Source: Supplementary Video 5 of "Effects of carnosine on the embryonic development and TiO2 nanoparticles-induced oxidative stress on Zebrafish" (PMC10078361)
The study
The authors keep zebrafish (Danio rerio) embryos in water containing the dipeptide carnosine (0.1, 1, 10 or 20 mM) or titanium dioxide nanoparticles, one embryo per well from the blastula stage, at about 26 °C with the solution renewed every 24 h. They check the embryos every 24 h up to 96 hours post fertilization (hpf) in a fish embryo acute toxicity test.

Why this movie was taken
It belongs to a set of ten showing untreated embryos and each carnosine dose at 48 and 72 hpf. This one is labelled 1 mM carnosine, 48 hpf; no nanoparticles are listed. It is a single colour view of one embryo, apparently an ordinary light microscope recording through a camera; no fluorescent marker or stain is mentioned. The genotype, frame interval, playback speed and scale are not given, and no clock or scale bar is seen in the supplied frames. The "clideo.com" text is a video editor watermark.

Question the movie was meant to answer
What do the form, heartbeat and any movement of an embryo kept in 1 mM carnosine look like at this stage?

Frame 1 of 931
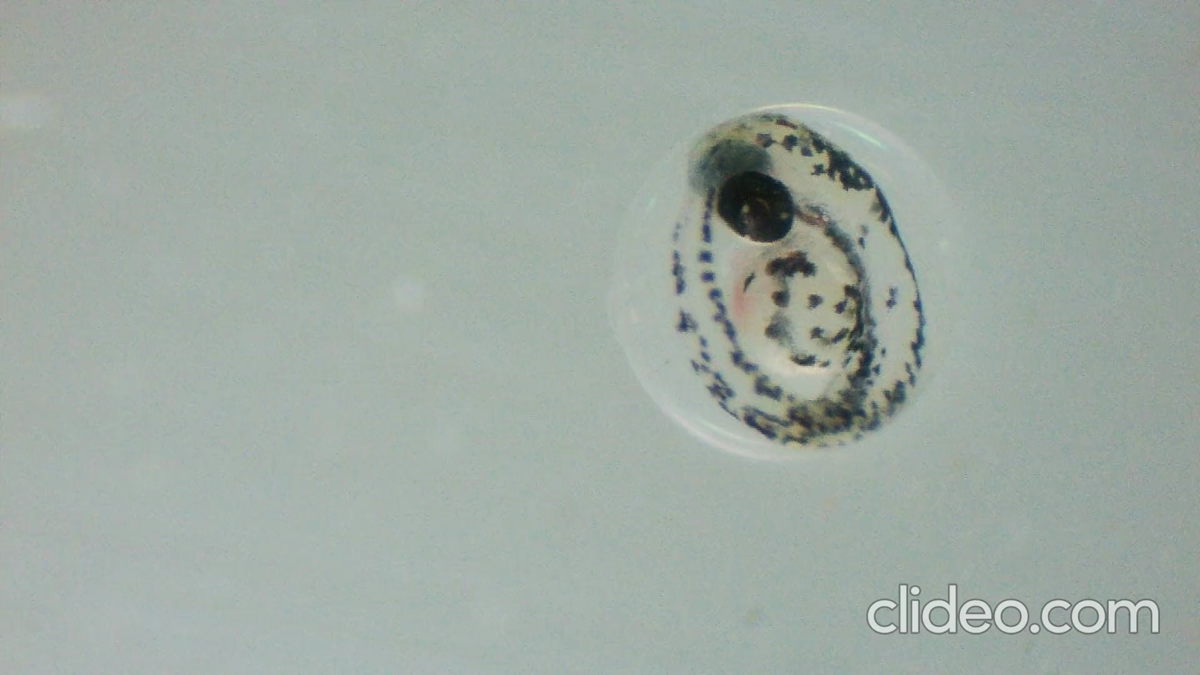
This is a living zebrafish embryo still inside its chorion, the clear shell it will break out of at hatching. It is fed by its yolk while a newly working heart drives red cells through the trunk and back across the yolk surface. In other zebrafish work oxygen at this age enters mainly by diffusion through the skin (PMC3925185), so an embryo can outlast a weak heartbeat, and heart function needs its own check. Spinal circuits and muscle by now support bouts of tail movement.

Carnosine (β-alanyl-histidine) buffers pH, binds metals and scavenges oxidants. With no nanoparticles listed, this movie asks whether 1 mM alone leaves form, heartbeat and movement intact.

The embryo looks well organised: its trunk follows the chorion wall and its tail folds round past the head. The retinal pigment epithelium has made the eye opaque, and neural-crest-derived melanophores have settled into stripes along the body and spread over the yolk. The untreated embryo labelled 48 hpf in the same set also has an opaque eye and heavy melanophores, so pigment gives no sign of a carnosine effect. The pink patch at the front of the yolk is haemoglobin, probably in blood returning to the heart's inflow; the untreated embryo has one in the same place. A fainter tint lies between eye and yolk, where the heart should be. I see no obvious swelling around the heart or yolk, but one still cannot show beating, flow or a carnosine effect.

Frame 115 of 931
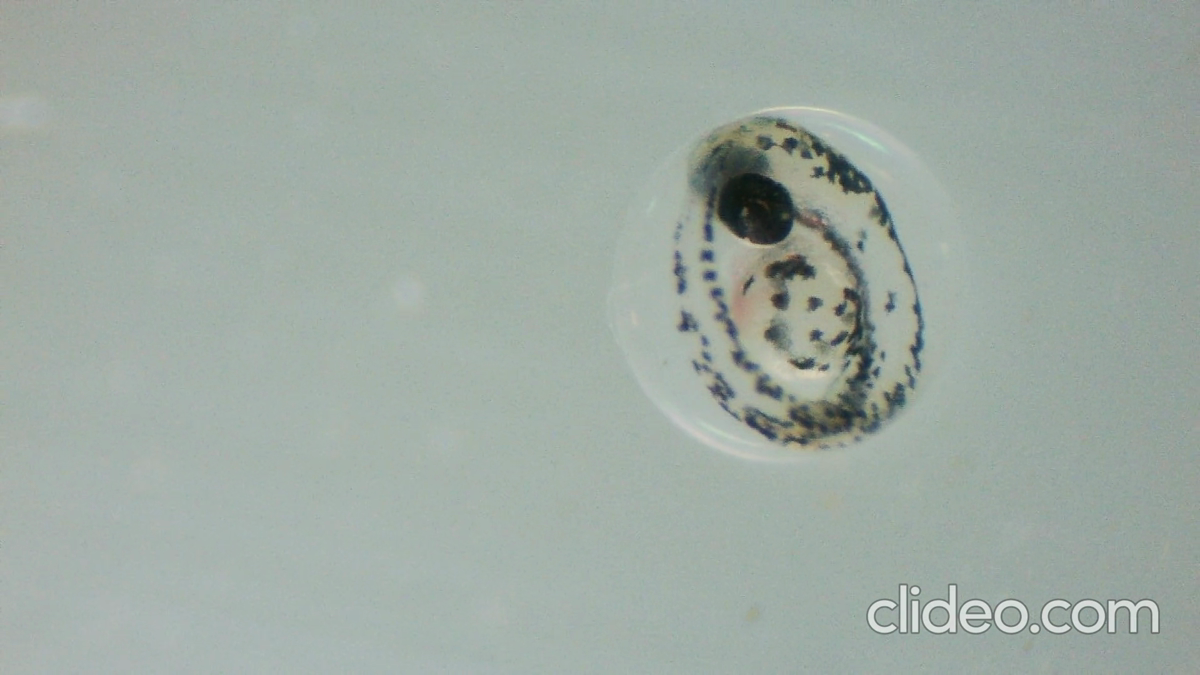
The heart is beating. Between the eye and the yolk, two neighbouring areas take turns holding haemoglobin: when the one under the eye fills with red cells, the one against the yolk empties, and the reverse. From about frame 60 this exchange repeats every six frames without a skipped beat; before that it is fainter and less even, but keeps about the same period. Two adjoining areas filling in turn are what an atrium and a ventricle passing blood between them would produce. Without a playback speed the rhythm cannot be turned into beats per minute. The haemoglobin-rich patch at the front of the yolk does not join the exchange, as expected of veins that hold blood throughout the cycle.

The skeletal muscle rests. From about frame 73 the embryo rocks from side to side by well under one percent of the chorion's width, but head, yolk and tail go together and the chorion rocks with them, so the egg is being moved passively. That quiet is not a sign of paralysis: in other zebrafish work, spontaneous coiling peaks before about 24 hpf and then declines, leaving longer quiet spells. The melanophores keep their arrangement, and the body and yolk keep their form in 1 mM carnosine.

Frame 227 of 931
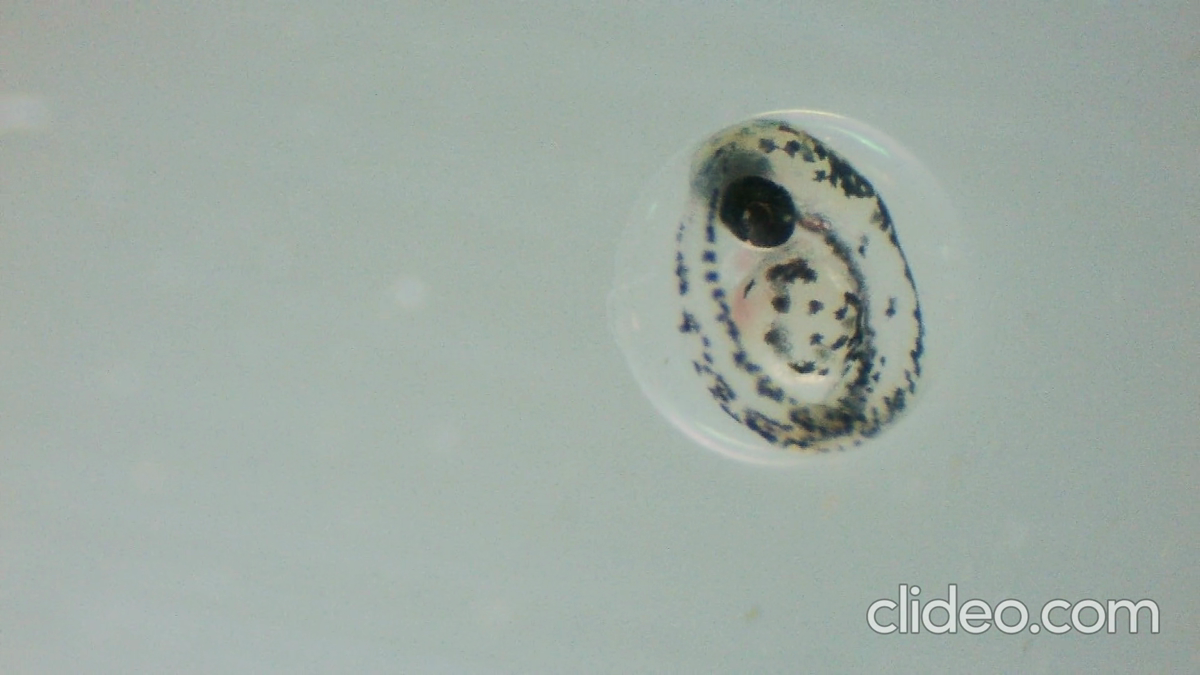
The heart beats steadily, and its two chambers can now be told apart with fair confidence. The areas under the eye and against the yolk keep exchanging red cells in strict opposition, one full cycle every six frames across this whole interval, with no skipped beat. The area against the yolk is fullest just before the area under the eye fills, then empties into that filling, and refills as the other empties. It also lies next to the steady patch of blood at the front of the yolk. It is therefore probably the atrium, taking venous blood from the yolk surface, and the area under the eye is probably the ventricle. With about three pictures per beat, the order is likely rather than certain. A leak or pooled blood would not come and go at a fixed rhythm.

The skeletal muscle stays quiet. The rocking dies away by about frame 165, and near frames 205–221 the embryo turns slightly, again with its chorion, so both movements are passive. The tail keeps its fold past the head, and the embryo shows no visible swelling or loss of form in 1 mM carnosine.

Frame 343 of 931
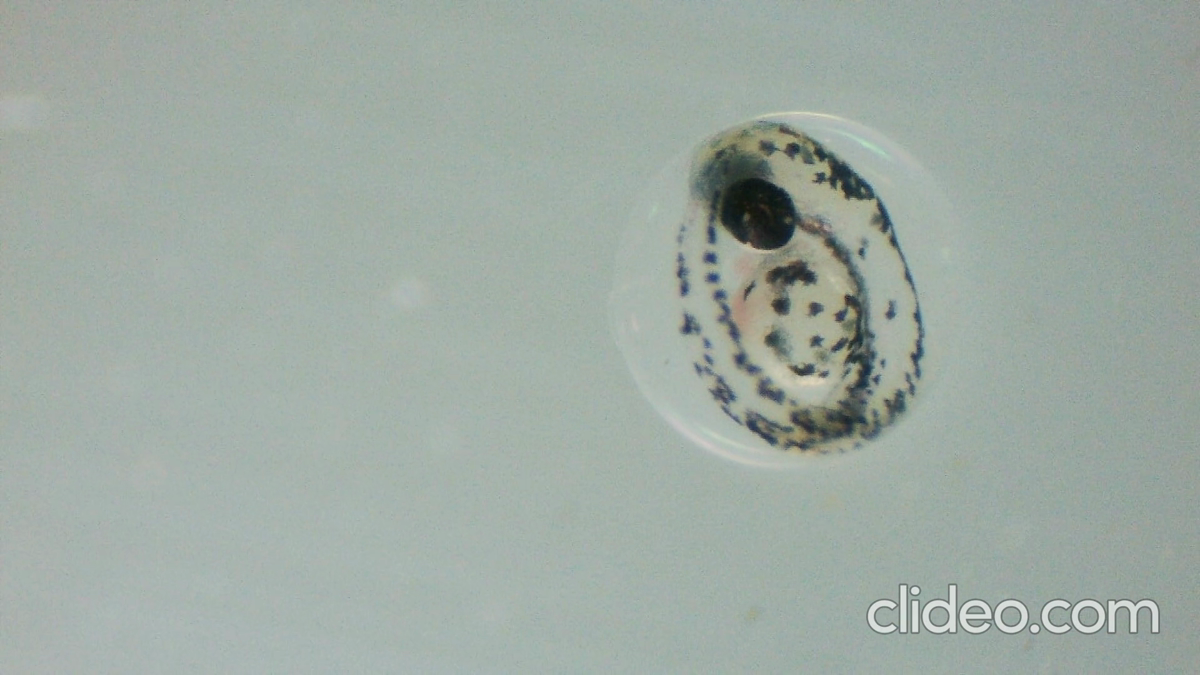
The heart goes on beating at the same pace, about one cycle every six frames, while the rest of the embryo stays at rest. The probable atrium and ventricle still fill and empty in opposition, and their swings remain several times larger than the colour noise. The picture now refreshes only about every three to four frames, so each beat is caught about twice. The smaller swing near frames 240–270 is therefore probably a matter of when in the beat the pictures fell, not a weaker heart; the full swing is back by about frame 300. The blood at the front of the yolk persists.

A thin reddish streak just behind the eye stays constant. It may be blood in a head vein, but I see no cells moving along it.

At about frames 325–329 the embryo is jolted sideways and swings back, rocking on to the end of the interval. The chorion jumps with it and the trunk and tail keep their fold, so this looks like a disturbance of the egg and not a muscle twitch. The melanophores also keep their positions and spread, showing no visible pigment response. Form remains intact in 1 mM carnosine, though this embryo alone cannot credit that to the dipeptide.

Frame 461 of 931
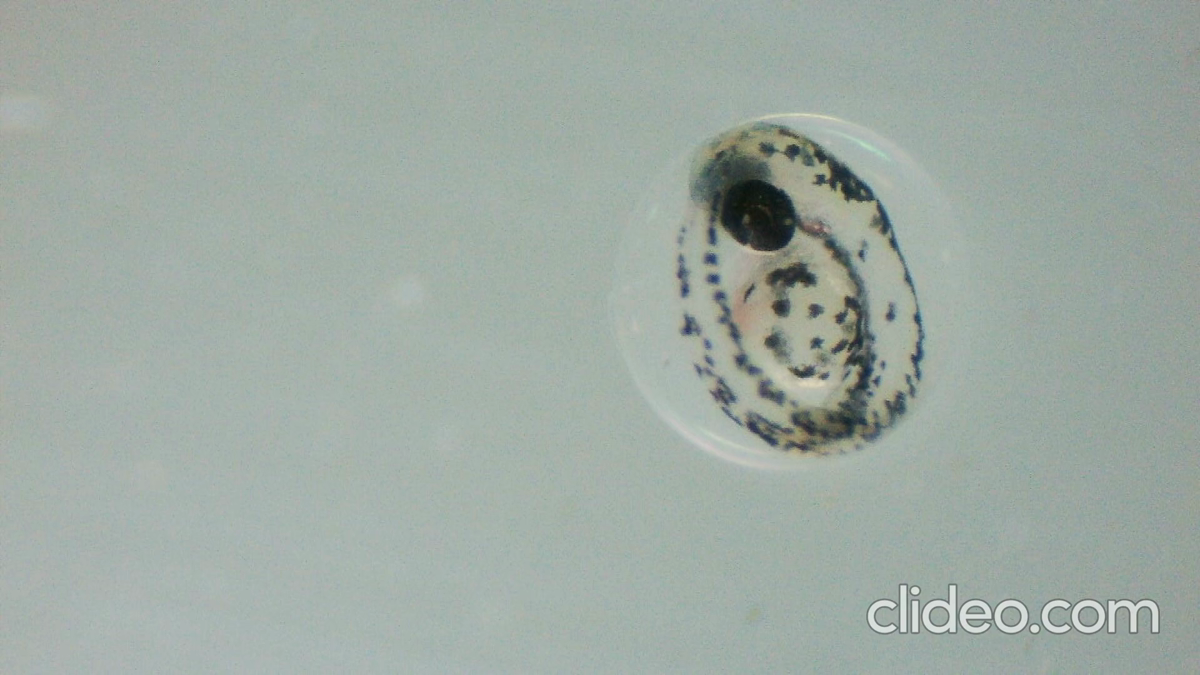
The heart is still beating, although the movie now shows it less faithfully. Pictures refresh only every four to five frames, not much faster than the beat itself, so each beat is caught once or twice at a shifting moment. That makes the probable ventricle under the eye seem to fade and return over tens of frames. Taken at the times the pictures actually appear, the filling of the two chambers still fits one cycle about every six frames, and one is full when the other is empty. The apparent fading is thus a strobe effect, not a failing or pausing heart, and the repeated emptying makes a leak or lasting pool of blood unlikely. The patch at the front of the yolk persists, as returning venous blood would.

The rocking that began with the earlier jolt fades by about frame 380. The skeletal muscle leaves no new posture: the trunk and tail keep their fold, the streak behind the eye stays put, and the yolk and heart region show no visible swelling. The embryo remains quiet and intact in 1 mM carnosine, but its capacity to move is untested here.

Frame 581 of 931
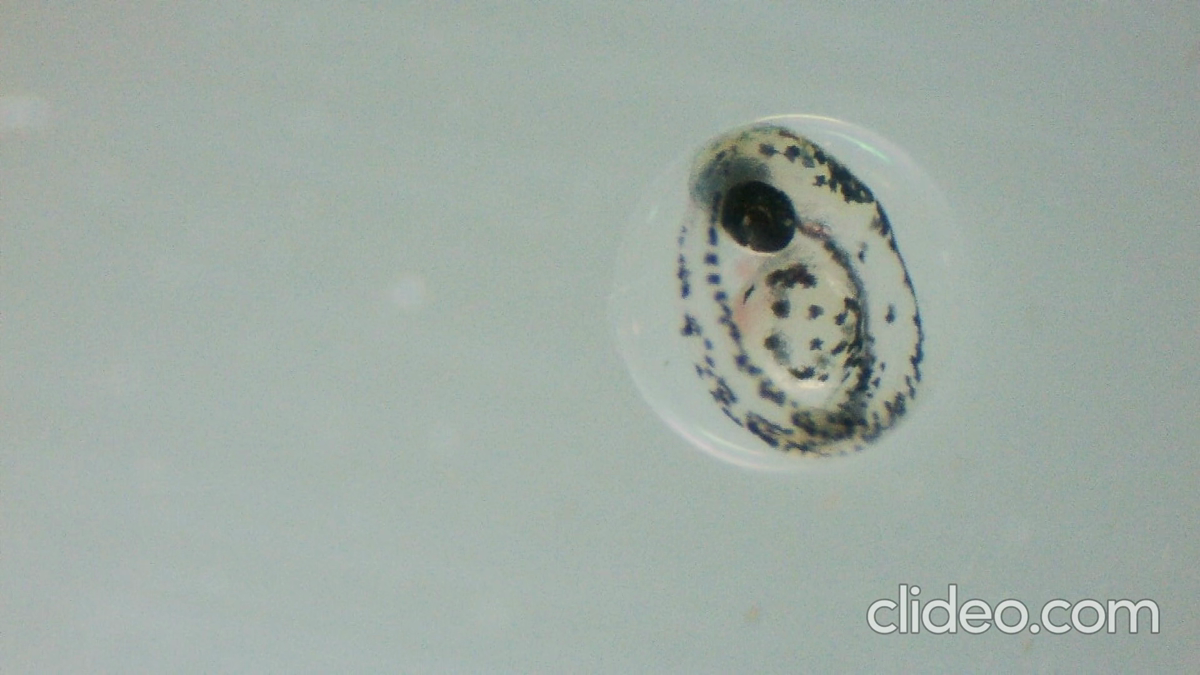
The heart keeps beating, though it can look as if it has stopped. From about frame 520 to 560 the probable ventricle under the eye appears to stay full while the probable atrium against the yolk stays pale, and then the ventricle slowly drains. This is not a pause. Pictures now refresh about every five to six frames, almost exactly once per beat, so successive pictures catch nearly the same moment of the cycle. Before this, the two chambers were still visibly trading blood, and across the interval their filling remains opposed and compatible with the same six-frame beat, though too few pictures remain to time it closely. The blood at the front of the yolk persists with small variations.

The trunk and tail muscles leave no new posture, and the melanophores keep their arrangement. The embryo also remains enclosed by its chorion, which shows no visible break. In other work hatching commonly falls around 48–72 hpf (PMC7005164), so being unhatched is not by itself a sign of delay. Carnosine is small enough that it probably crosses the chorion's pores, but uptake into the embryo's tissues is not shown here.

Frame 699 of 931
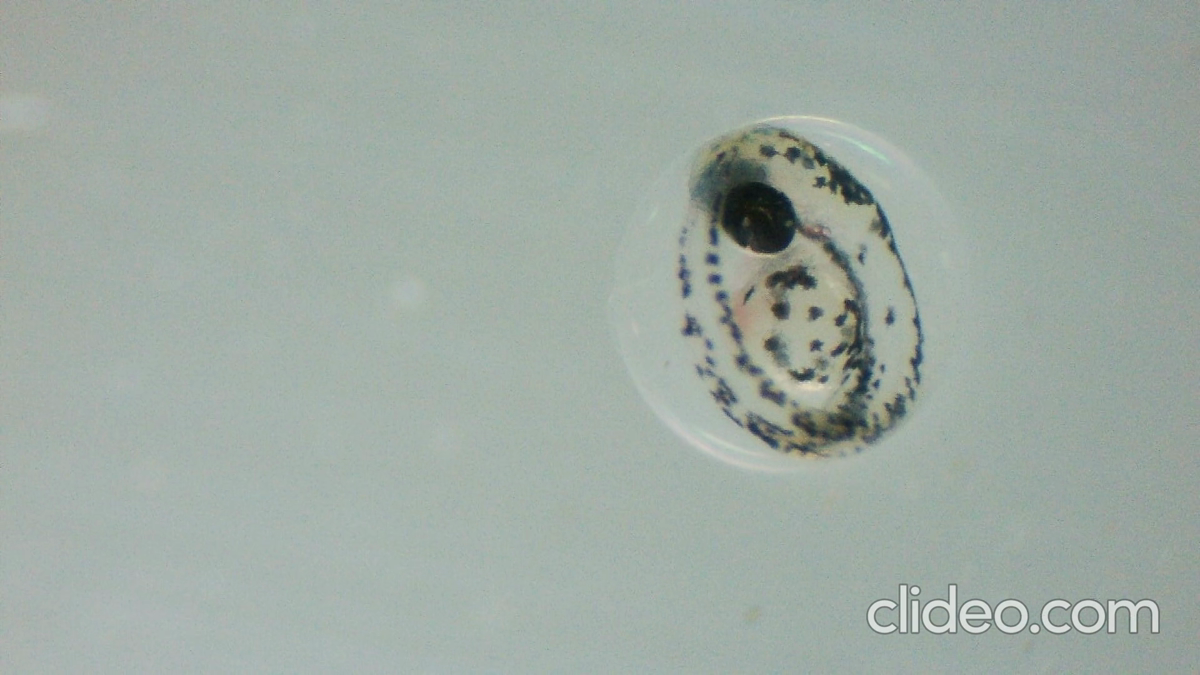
The heart is still moving red cells back and forth between two chambers while the skeletal muscle rests. Early in the interval the probable ventricle under the eye finishes its apparent slow emptying as the probable atrium against the yolk fills; both then swing up and down again from picture to picture. The opposition between them is among the clearest in the movie: whenever one is rich in haemoglobin the other is pale. The slow start is again a strobe effect, since pictures appear only about once per beat, and so few pictures cannot give a rate for this interval on their own.

The blood at the front of the yolk persists and does not alternate with either chamber. That fits an inflow region, probably the sinus venosus or common cardinal vein, that holds blood throughout each beat.

The trunk and tail keep their fold, and the melanophores and the streak behind the eye hold their places, so no lasting posture change or new pooling of blood appears. The embryo and chorion continue a slow, shared drift, as if the egg were gradually rolling. The yolk and heart region show no visible swelling, so form remains intact in 1 mM carnosine.

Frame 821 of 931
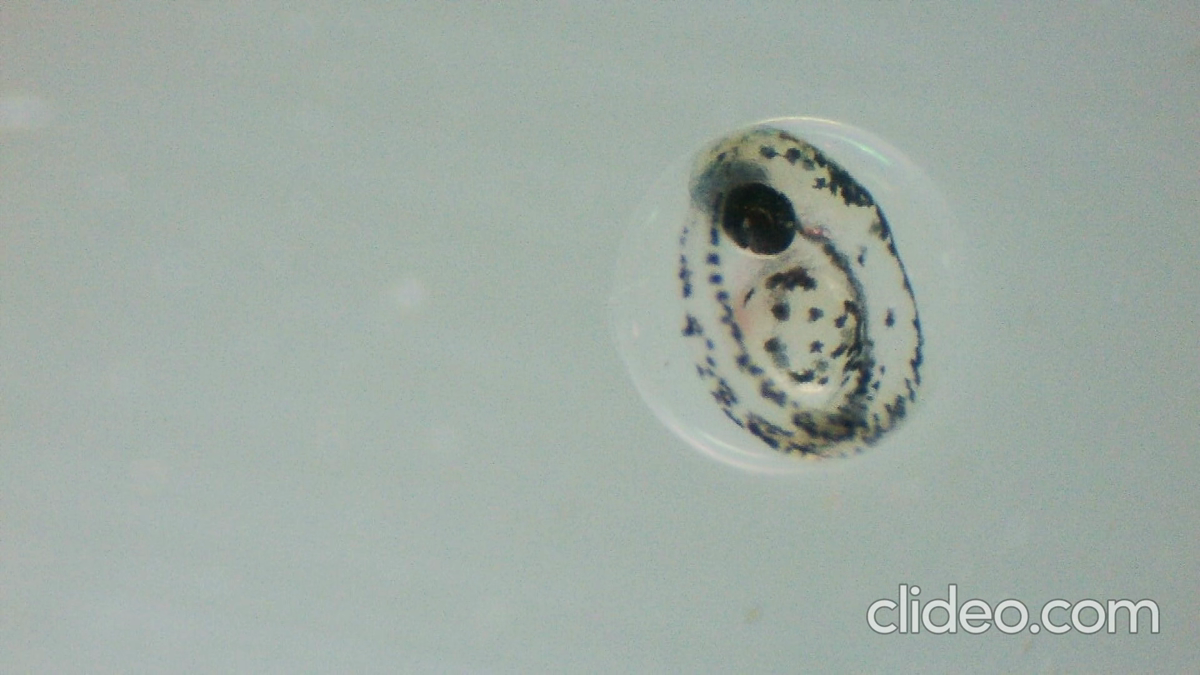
The heart is still beating: the probable ventricle under the eye and atrium against the yolk go on filling in turn, with swings as large as in earlier intervals. Only one picture appears every seven or so frames, which is less than one per beat, so single beats cannot be followed. Even so, the timing of full and empty pictures still agrees with one cycle about every six frames. The pumping therefore shows no visible slowing or weakening.

The patch at the front of the yolk never disappears, but it becomes about a tenth paler than in the previous interval. The streak behind the eye does not pale and the chambers fill as strongly as before, so the embryo is probably not losing blood; the slow roll of the egg has more likely changed the view of this vein. The embryo has made enough haemoglobin to tint its blood. In other zebrafish work, the red cells at this age are mainly the primitive generation, formed from mesoderm in the trunk before circulation began. Severe anaemia therefore looks unlikely in 1 mM carnosine, although cell number and flow cannot be measured here.

The trunk, tail and eye show no contraction that left a new posture. The yolk and heart region still show no visible swelling.

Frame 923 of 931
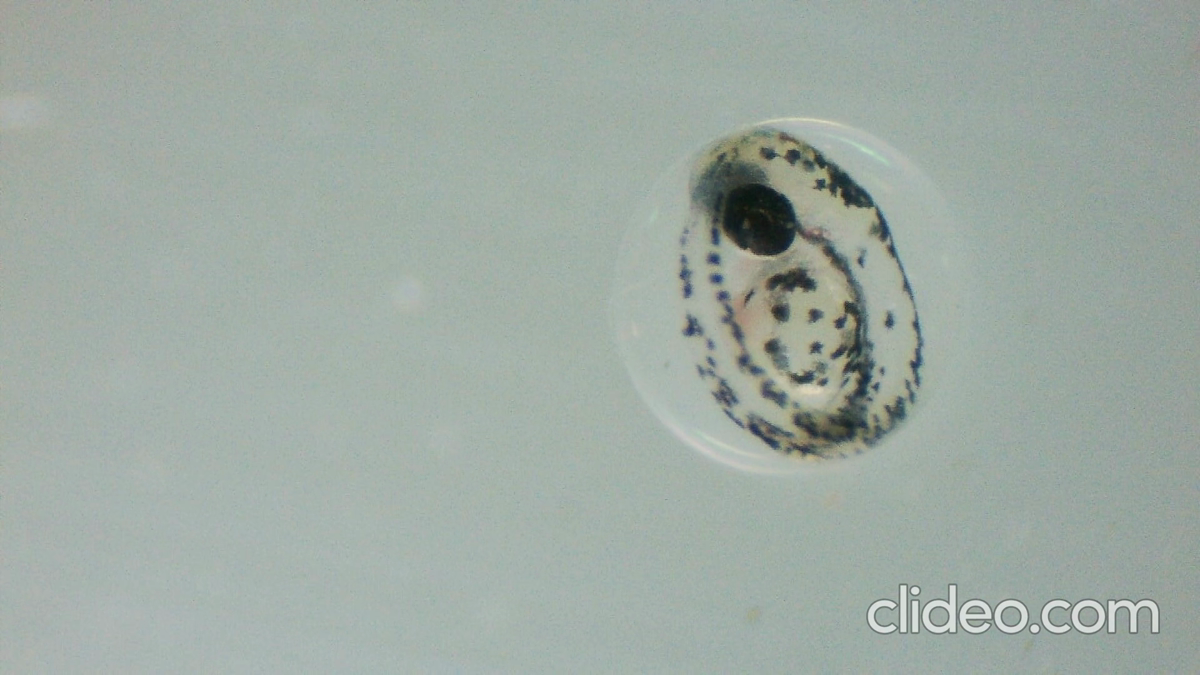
The heart is still exchanging blood between its two chambers as the movie ends. The exchange is again within the gap between eye and yolk: near frame 843 the probable ventricle under the eye is full of red cells while the probable atrium against the yolk is pale, and a few pictures later the atrium is full and the ventricle pale. The patch at the front of the yolk takes no consistent part in this, so it remains best read as venous blood waiting at the inflow. It is paler than at the start but steady. Only about a dozen pictures fall in this interval, each held longer than a beat, so they show that the heart still pumps but cannot give its rate.

The trunk and tail have left no new posture by the movie's end, and the yolk and heart region remain free of visible swelling. This embryo therefore looks intact and quiet in 1 mM carnosine, with a working two-chambered heart; subtle cardiac effects, touch responses and any benefit from the dipeptide remain untested here.

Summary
This zebrafish embryo, still inside its chorion, lives on its yolk while a young heart pumps red cells. Haemoglobin makes the blood faintly visible. With no clock, times are frame numbers.

At frame 1 the body is well formed: the eye is opaque, melanophores line the trunk and yolk, and the tail folds past the head. Blood marks the front of the yolk throughout. Between eye and yolk, two neighbouring areas fill and empty in strict opposition, probably the atrium against the yolk and the ventricle under the eye. From about frame 60 to 275 the exchange repeats every six frames with no skipped beat seen. Later the picture refreshes ever more rarely, from every second frame or faster to about every eighth, so the heart seems to fade, or to stay full near 520–560. The picture times still fit about six frames per beat.

The skeletal muscle leaves no new posture. The embryo rocks slightly (frames 73–165 and 325–380) and turns near 205–221, but its chorion moves too. Both also drift slowly to the end, by about 4% of the chorion's width, as a rolling egg would. Form holds to frame 923.

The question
The movie answers this largely. Form: in frames 1, 227, 461, 699 and 923 the embryo kept in 1 mM carnosine has an orderly head, eye, trunk and tail, with no obvious swelling of the yolk or heart region. Heartbeat: present, two-chambered and regular where single beats can be followed (60–275). Beats per minute cannot be read without the playback speed; other work gives about 197 per minute at 28 °C (PMC7005164). The clip of an embryo in 0.1 mM carnosine at 48 hpf also shows one beat about every six frames, so the two hearts keep a similar pace if both clips play at one speed. Movement: none of its own is seen, but brief twitches could fall between pictures, especially late, and no touch was given. One embryo per dose cannot show whether carnosine has any effect.

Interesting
1. Heart pace could be compared across doses from these clips. Confidence is high that this heart beats regularly, moderate for the chamber names and order, and low for any dose comparison. Obtain the true frame rates, or record at high speed with heart muscle and red cell reporters, and measure rate and chamber delay in many embryos.

2. Blood at the front of the yolk becomes paler after about frame 700 while the beat stays strong. The rolling egg changing the view is the likelier cause; less returning blood is the alternative. Confidence is low. Hold the egg still and track red cells in the vein.

3. The embryo keeps one posture throughout. This could be ordinary rest, confinement by the chorion or reduced excitability; rest is most likely, but the last is untested. Count spontaneous movements over longer recordings, then compare touch responses after dechorionation with untreated siblings.

